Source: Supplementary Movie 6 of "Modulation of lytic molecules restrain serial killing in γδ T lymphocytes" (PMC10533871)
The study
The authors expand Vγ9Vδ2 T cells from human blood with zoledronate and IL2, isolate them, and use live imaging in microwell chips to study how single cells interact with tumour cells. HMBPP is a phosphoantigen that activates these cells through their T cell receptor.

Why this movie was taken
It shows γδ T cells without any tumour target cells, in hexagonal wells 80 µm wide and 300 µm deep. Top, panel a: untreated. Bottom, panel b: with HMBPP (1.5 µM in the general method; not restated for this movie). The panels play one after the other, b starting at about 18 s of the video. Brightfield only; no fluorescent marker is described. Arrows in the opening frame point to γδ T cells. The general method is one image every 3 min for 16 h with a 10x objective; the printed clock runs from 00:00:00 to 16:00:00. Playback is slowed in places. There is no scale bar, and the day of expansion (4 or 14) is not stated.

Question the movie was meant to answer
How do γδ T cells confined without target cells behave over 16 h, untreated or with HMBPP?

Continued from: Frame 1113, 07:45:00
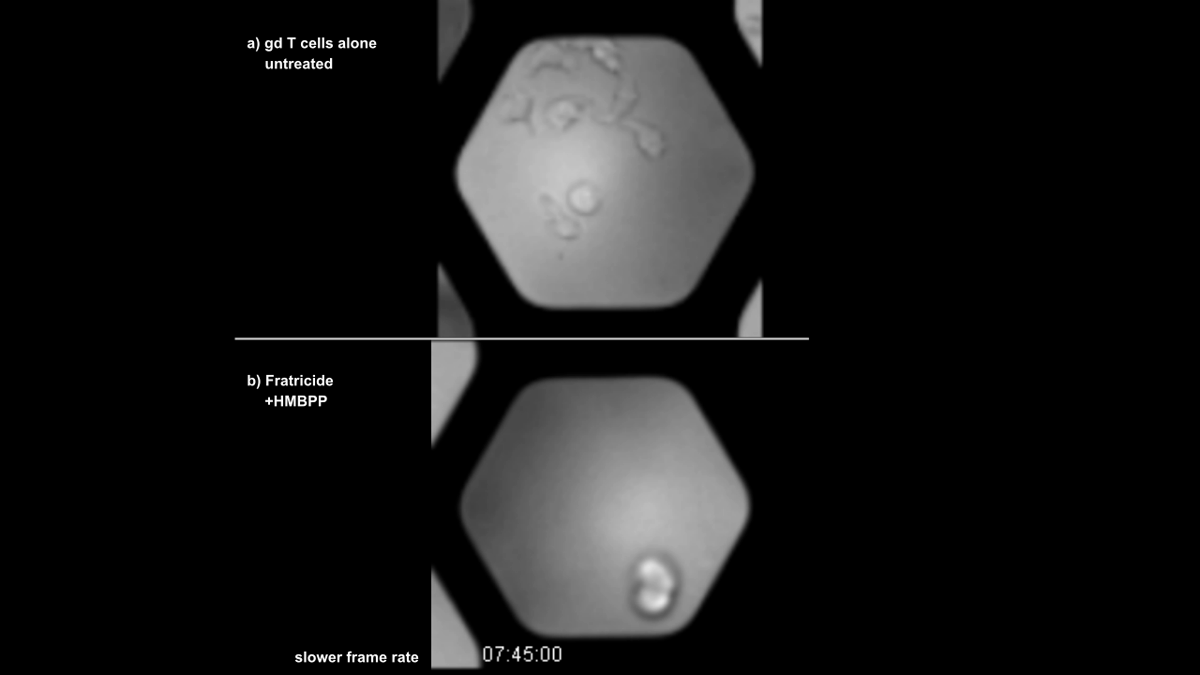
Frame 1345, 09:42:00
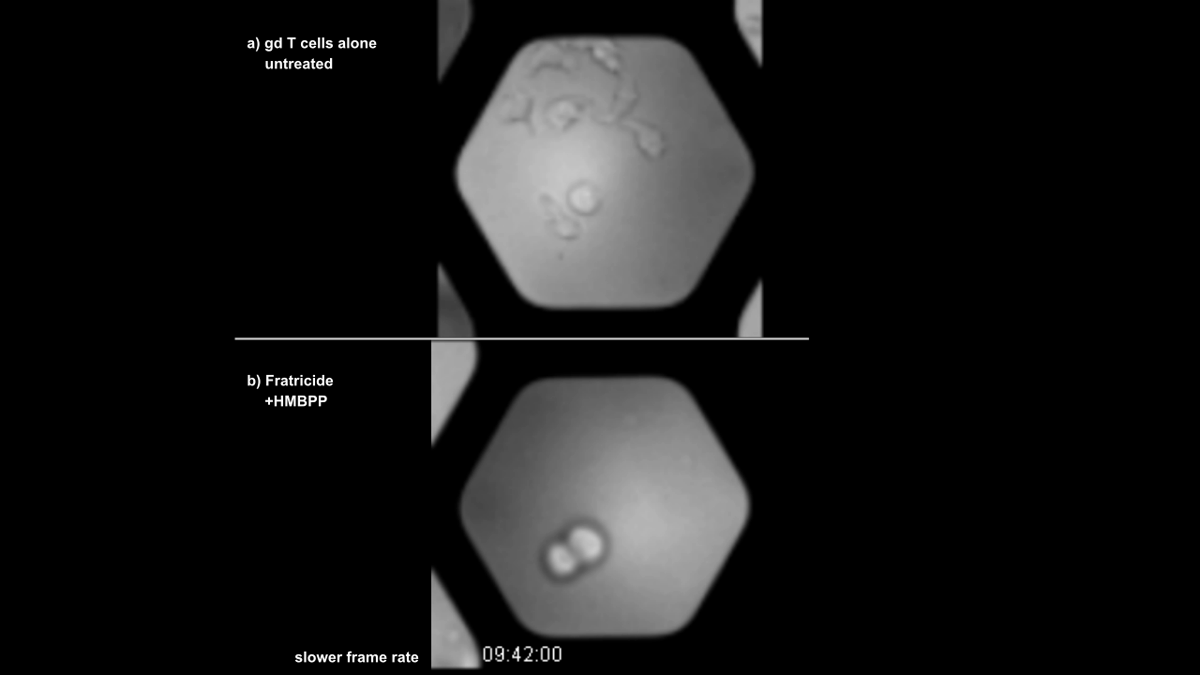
The HMBPP-treated sisters stay locked together, so the compact pair that formed around 6:54 is a stable conjugate of almost 3 h, unlike the shifting contacts seen among untreated cells. Neither regains a front or tail. The pair tips nearly end-on at 7:51–7:57, and a few knobs and one small projection beside the contact, seen from 7:57 to 8:06, are the only clear protrusions, so their cortex probably stays contractile without polarising. The pair tumbles through many orientations and wanders at least 50 µm, ending only about 25 µm from its start. That averages roughly 0.4–0.5 µm/min or a little more, well below their earlier crawling speed, and probably reflects weak traction or drift rather than directed migration.

Sustained arrest fits a receptor-driven stop signal, but adhesion alone could also hold them. By 9:42 the cells are rounder, with a sharper waist, so the contact may be narrower than I inferred. One looks slightly smaller, perhaps from its depth. Neither bursts or fragments, so killing is still not visible; in other work, ordered lipids and exposed phosphatidylserine shield cytotoxic T cells from their own perforin (PMC6881447), which could delay or prevent it.

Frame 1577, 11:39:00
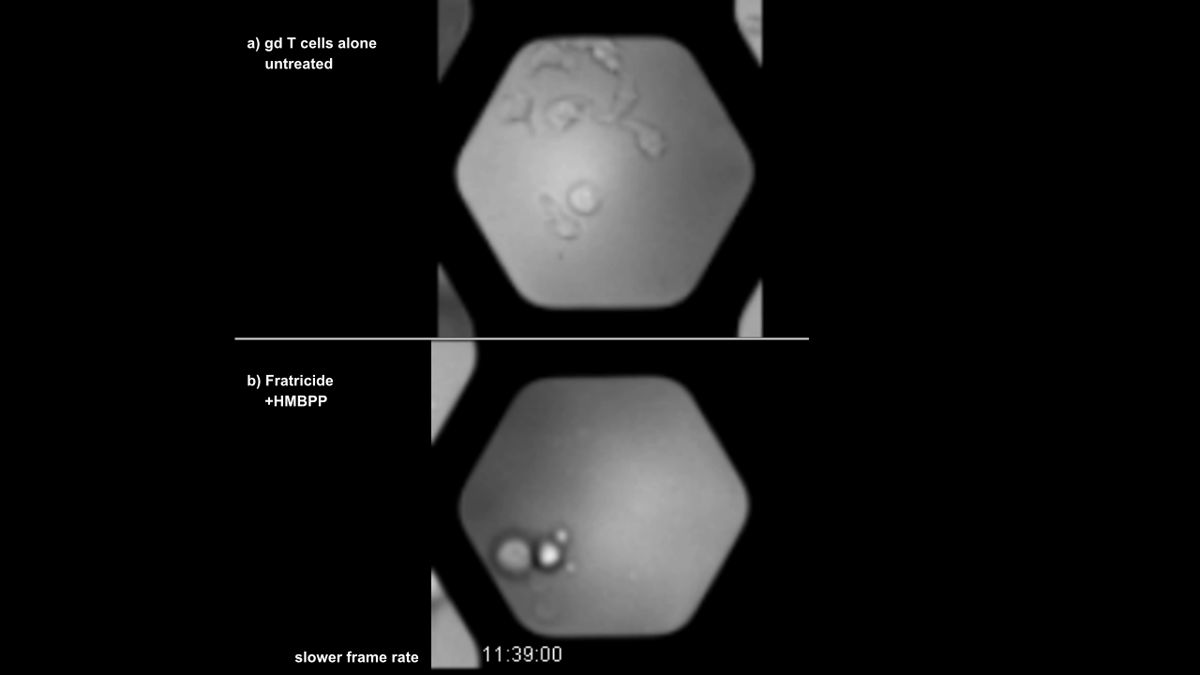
One HMBPP-treated sister dies while the other survives, the first visible outcome consistent with fratricide. Its surface roughens at 10:36–10:39, almost 4 h after the pair became compact. Blebs appear at 10:48, a thin process reaches toward the wall at 10:51, and by 11:00 the cell has become a beaded cluster against its intact partner. At 11:24 it has condensed, and by 11:39 it is a refractile body roughly 5–6 µm across with small satellites, some already drifting free, beside a survivor of about 9 µm.

Blebbing followed by condensation resembles apoptosis: in other cells, caspases cleave ROCK1, which drives forceful contraction and membrane blebbing (PMC8087448). Some lobes apparently merge again, so not all were detached fragments at 11:00.

Granzymes delivered through perforin, or Fas ligand, could have started this. Protection from perforin is not absolute, since cytotoxic T cells can be killed by sisters that present the antigen they recognise (PMC6881447). The prolonged contact supports killing by the sister, as the authors label it, but activation-induced or spontaneous death remains possible. The survivor stays round beside its dying partner, with no clear return to crawling.

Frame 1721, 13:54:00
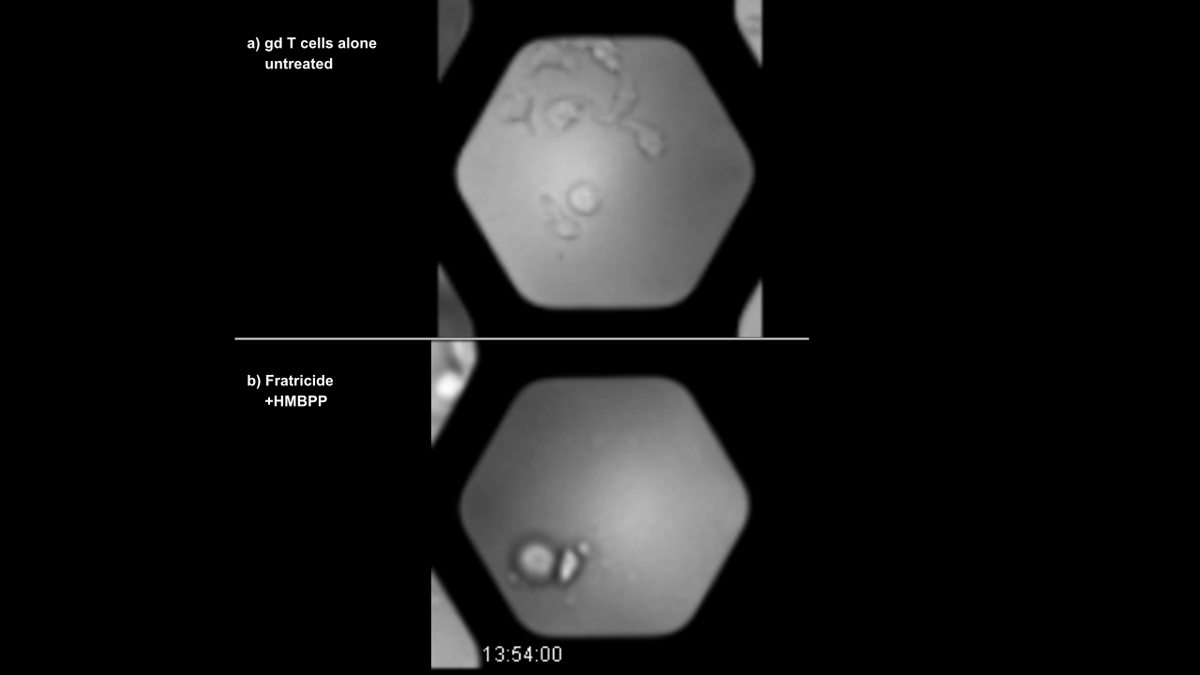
The HMBPP-treated survivor stays intact but arrested beside its dead sister, about 3 h after the first blebs. It remains about 9 µm across and shows no front, tail or blebs. The pair swings around by 11:51 and part of the way back by 13:06, drifting a few micrometres, and then hardly moves, so the survivor is not crawling away.

The dead cell is now a narrow, refractile body with its flatter side toward the survivor. This could be further condensation, though the turn of the pair may simply show it edge-on. It neither fades nor swells as in late membrane rupture, and the survivor does not engulf it. The small bodies scattered around both cells by 12:15, some changing position and depth between frames, are probably apoptotic fragments that have come loose.

Cytotoxic T cells generally detach once caspases act in their target. Failure to do so does not rule out fratricide, but suggests lingering adhesion or receptor signalling, or injury to the survivor itself. Its intact outline does not prove full viability.

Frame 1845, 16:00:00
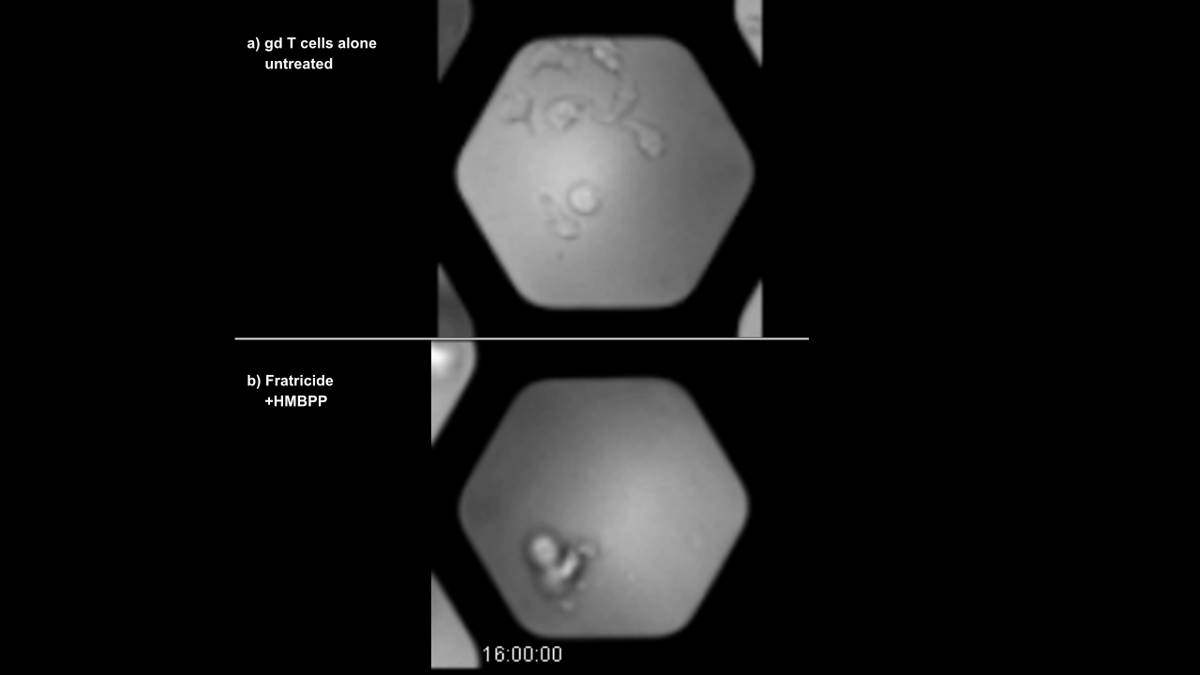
The HMBPP-treated survivor changes shape at last, but the movie ends before showing whether it is dying or moving again. It stays round and intact until 15:36. At 15:39 it is narrower and lopsided, with a bright off-centre patch and a hazy lobe. At 15:42 it is drawn out toward its dead sister, at 15:48–15:51 it is angular with small corners, and by 15:54 a smaller round body sits beside a broad, blurred lobe spread along the dead cell. At 16:00 that main body is about a quarter narrower than before.

Apoptotic contraction is possible. However, the cell has not broken into bright beads as its sister did within about 12 min of its first blebs, and the lobe may hold the missing volume, so renewed protrusion is about as likely. Division fits less well, since no two similar daughters appear.

The change starts nearly 5 h after its sister first blebbed, too late for a fresh attack by the dead cell. If it is death, slow injury exchanged while both lived could explain it, as could activation-induced death, often through Fas.

The untreated cells ended 16 h intact and motile. That contrast fits HMBPP-driven fratricide, but two wells cannot prove it.

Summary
Vγ9Vδ2 T cells crawl by pushing an actin-rich front and drawing in a tail, and from other work HMBPP-bound butyrophilins on a neighbour can engage their receptor. Untreated cells stayed motile for 16 h and divided: round cells were replaced by two smaller bodies at 5:21, 6:48, about 8:40 and 12:42. Their visible number rose from three to about eight, through these divisions and probably some return from higher in the well. None visibly died.

With HMBPP, one evident cell stayed round to 0:36 and very probably divided at 0:42. Its daughters polarised by 0:57 and crawled mostly tail to tail, though a gap opened at 1:03, until they parted between 4:24 and 4:33. They met again by tail from 5:09, stood clearly apart at 6:18–6:24, and from 6:54 were compact and held together, turning and drifting without polarising. One roughened at 10:36, blebbed from 10:48 and had condensed by 11:24 as in apoptosis. Its sister stayed round and arrested until 15:36, then became narrow, angular and lobed. Whether it was dying or protruding again is unresolved at 16:00.

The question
The movie answers partly. Untreated γδ T cells without targets crawl, divide, contact one another without lasting arrest and remain intact, as this well shows throughout. With HMBPP, cells also divide and crawl (0:42 to 6:24), then form a lasting contact (6:54 to 10:48), and one dies (10:48 to 11:24). This sequence is consistent with fratricide but does not demonstrate it: brightfield shows neither receptor engagement nor lytic delivery, and activation-induced or spontaneous death remains possible. The wells also differ in starting cell number, and there is one per condition, so the contrast cannot firmly be assigned to HMBPP.

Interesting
1. The presumed killer and victim are very probably newborn sisters, so they probably share a receptor. HMBPP may make clonal relatives recognise each other. I am confident of the division, less of the killing. Test by tracking labelled lineages in wells holding sisters or unrelated pairs, with HMBPP and with butyrophilin blockade.

2. The daughters kept returning to tail-to-tail contact for hours, yet twice stood apart with no visible strand before their final embrace. Sticky uropods may keep sisters together more than an uncut midbody bridge does. Tail-joined cells also appear in the untreated well (9:06, 15:30 to 15:48), so HMBPP is not required. I am moderately sure of the re-adhesion, less of its cause. Test with tubulin, membrane and ESCRT-III reporters, and uropod adhesion blockade, with and without HMBPP.

3. Death followed almost 4 h of compact contact, and the survivor stayed arrested for nearly 5 h more. This could mean slow or sublethal mutual injury, or activation-induced death. The delay is clear; the cause is a guess. Test with calcium, caspase and membrane-integrity reporters, perforin or Fas ligand blockade, and wells holding one non-dividing HMBPP-treated cell.

